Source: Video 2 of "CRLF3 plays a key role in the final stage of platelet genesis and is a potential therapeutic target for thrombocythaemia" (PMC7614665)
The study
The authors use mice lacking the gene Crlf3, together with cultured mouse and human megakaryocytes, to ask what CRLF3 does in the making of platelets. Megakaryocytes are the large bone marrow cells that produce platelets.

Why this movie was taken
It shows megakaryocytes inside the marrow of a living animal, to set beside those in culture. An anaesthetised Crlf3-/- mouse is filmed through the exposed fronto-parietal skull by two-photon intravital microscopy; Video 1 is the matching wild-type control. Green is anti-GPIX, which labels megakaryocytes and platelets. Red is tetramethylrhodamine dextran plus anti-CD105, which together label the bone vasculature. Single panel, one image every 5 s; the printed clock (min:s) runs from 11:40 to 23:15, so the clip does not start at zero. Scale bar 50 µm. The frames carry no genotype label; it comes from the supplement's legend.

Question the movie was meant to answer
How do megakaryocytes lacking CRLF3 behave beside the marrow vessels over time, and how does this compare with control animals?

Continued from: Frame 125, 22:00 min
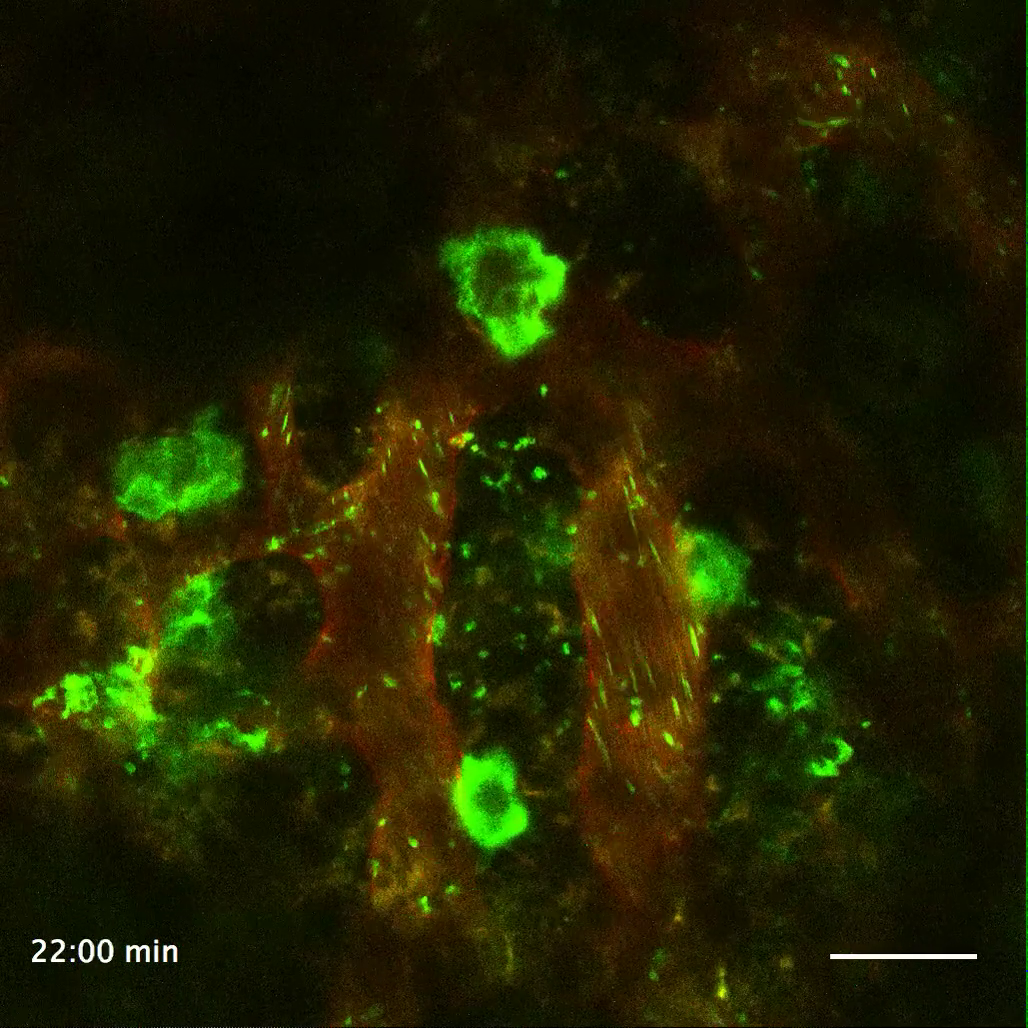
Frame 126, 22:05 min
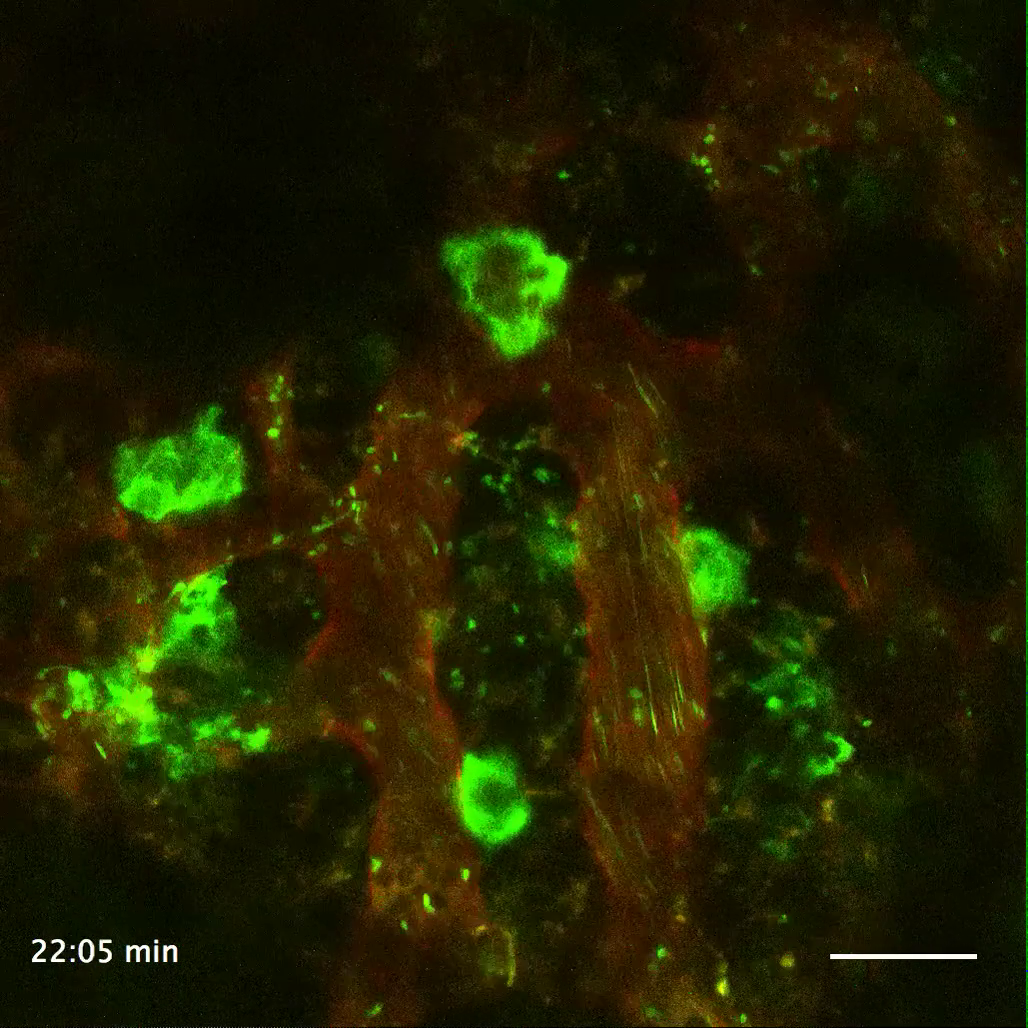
The Crlf3-/- megakaryocytes probably did not remodel in these 5 seconds; another small depth shift now cuts them at a different level. The large cell, or pair, on the left branch looks fuller in its upper part, with a sharp margin against the vessel wall, and its lower clumps nearly join, while its outer end dims and looks ragged. The cell on the right sinusoid's far wall and the cap opposite brighten at the same time, so the ragged end is not good evidence of fragmentation. The round and lobed cells stay whole.

The thread across the mouth of the left branch survives the shift. Its swellings keep nearly the same positions although the line between them looks broken, as expected when a thin, curved process is cut slightly off its axis. Its course can still be followed to the far lip of the branch.

In the right sinusoid, long parallel streaks show brisk flow, while compact material remains in mid-vessel near the body seen before, again suggesting that something is held there.

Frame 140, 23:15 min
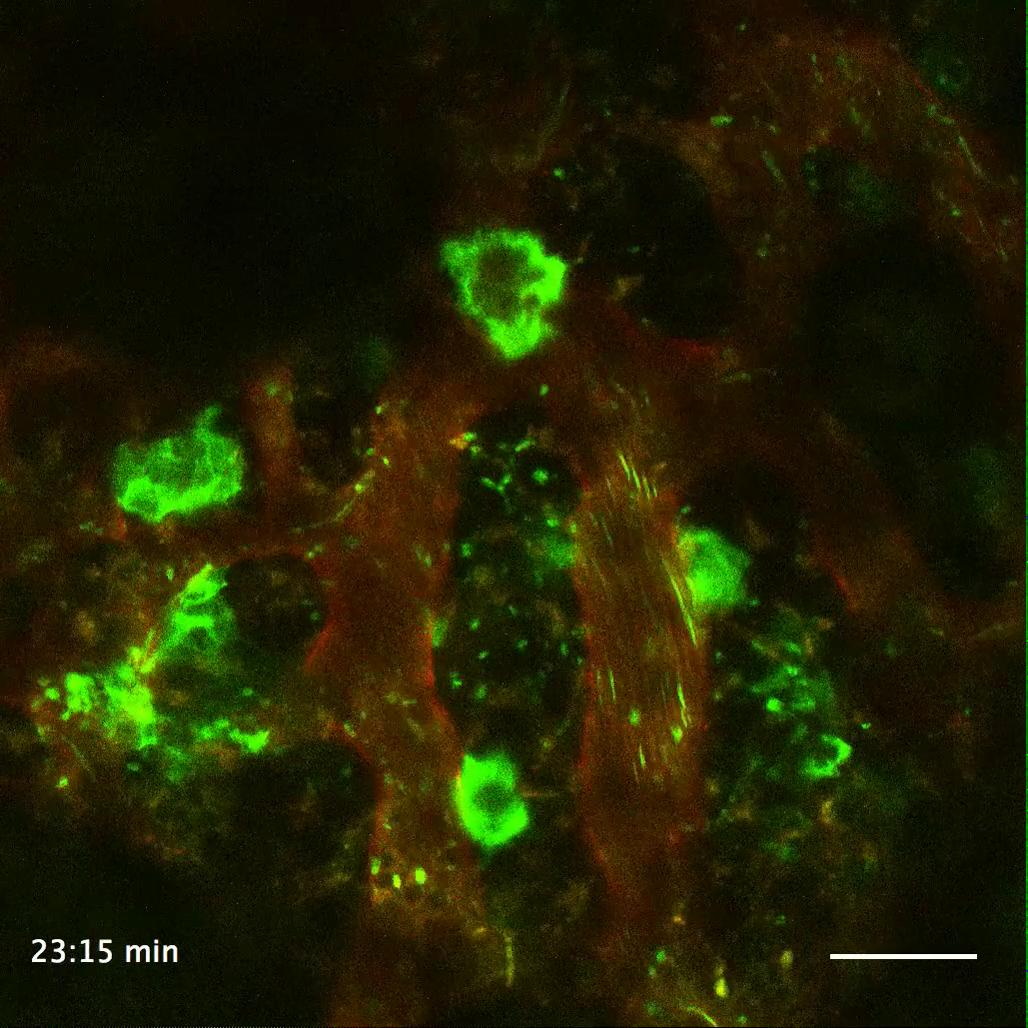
The large Crlf3-/- megakaryocyte, or pair, on the left branch ends the film with a probable proplatelet reaching into the main sinusoid. Its thread now curves round the far lip of the branch, the way the blood appears to run. Its outer end goes from about 50 to 60 µm along the path by 22:35 and then holds. Nearer the cell the line is very faint at this depth, so a thin stalk may be out of section, or the outer part may have let go and be creeping along the wall. No piece is seen to leave, and the cell keeps its bulk and lower clumps. A thick rod at its other end at 22:40 vanishes within 10 seconds, fitting a passing platelet or fragment.

The round and lobed cells keep their outlines, whole and beside perfused vessels. In the right sinusoid, GPIX-positive streaks gather along the flank of the far-wall megakaryocyte, thicken into a bundle around 23:05, and a band still follows it at the end. The same happened near 12:15 and at 21:40 without loss of cell bulk, so platelets running close past the cell are likelier than shedding. The compact body in mid-vessel stays in its place, supporting a held platelet or fragment.

Across 11.5 minutes, one cell therefore probably extends a process while most show no change. Whether this differs from normal depends on the wild-type film.

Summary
Megakaryocytes settle against marrow sinusoids and push extensions through the endothelium, which become platelets. In this Crlf3-/- mouse, most megakaryocytes stayed whole and in place from 11:40 to 23:15, while GPIX-positive platelets streaked through perfused vessels and were replaced within seconds.

Most apparent remodelling came from tissue moving in jumps: sideways by 4-5 µm at 14:05-14:10, and in depth at 14:40, 15:55, 19:25, 20:25 and 22:05, when distant cells changed together.

The large megakaryocyte, or pair, on the left branch was the exception. From the start it had a strand about 35 µm long on the branch wall. This was out of section from 14:40, returned at 19:25 on the same path, lifted off the wall from 19:40, and reached about 60 µm, into the main sinusoid, by 22:35. Its swellings moved outward at roughly 10 µm per minute, much slower than blood. It is probably a proplatelet; release was not seen. A thread about 50 µm long in the right sinusoid at 21:55 was gone by 22:00, so it was not anchored.

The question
The movie answers partly. Crlf3-/- megakaryocytes sit beside perfused sinusoids, most change little in 11.5 minutes, and one probably extends a proplatelet; 19:25, 20:35, 21:15 and 23:15 show this best. The frame at 17:25 lies at another depth and cannot be compared directly for shape.

The wild-type film (Video 1, seen here from 14:20 to 27:40) looks broadly alike: a round megakaryocyte keeps its shape for many minutes, while one cell on a sinusoid wall pushes a club-ended thread into the lumen, from about 35 µm at 25:05 to about 95 µm at 27:35. The wild-type thread is thicker and clearer. Its faster lengthening cannot be read as a genotype effect from one thread each. The authors' legend says proplatelet formation is not impaired, which this film fits but cannot prove: a handful of cells in one mouse, viewed in a single plane, give no rate.

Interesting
1. The left-branch thread lengthens while its swellings spread apart, and its inner part fades. It could be an intact proplatelet on a thin stalk, a piece that has let go, or platelets creeping in file along the wall. I am fairly confident that it is not free-flowing platelets, less so that it is still attached. Fast volume imaging with a tubulin or membrane label, in both genotypes, would tell.

2. A compact GPIX-positive body holds one place low in the middle of the right sinusoid from 11:40, and again whenever that depth returns, to 23:15; a group near the far wall is there early but not steadily later. They could be held platelets, large fragments still maturing, or tethered proplatelet ends. Something is held; what it is remains unknown. Small bodies also stay fixed in the marrow between the vessels, including a ring about 5 µm wide. These could be megakaryocyte remnants or labelled material inside macrophages. Macrophage and nuclear labels in stacks would test both.

3. In the deeper section, from 14:40 to 19:20, the lobed cell's centre carries dextran as bright as the neighbouring sinusoid, and platelet streaks cross it repeatedly. Blood passes there; whether the cell surrounds the lumen, bulges into it or merely lies above or below is uncertain because of depth blur. High-resolution stacks, or electron microscopy of the same cell, would decide.

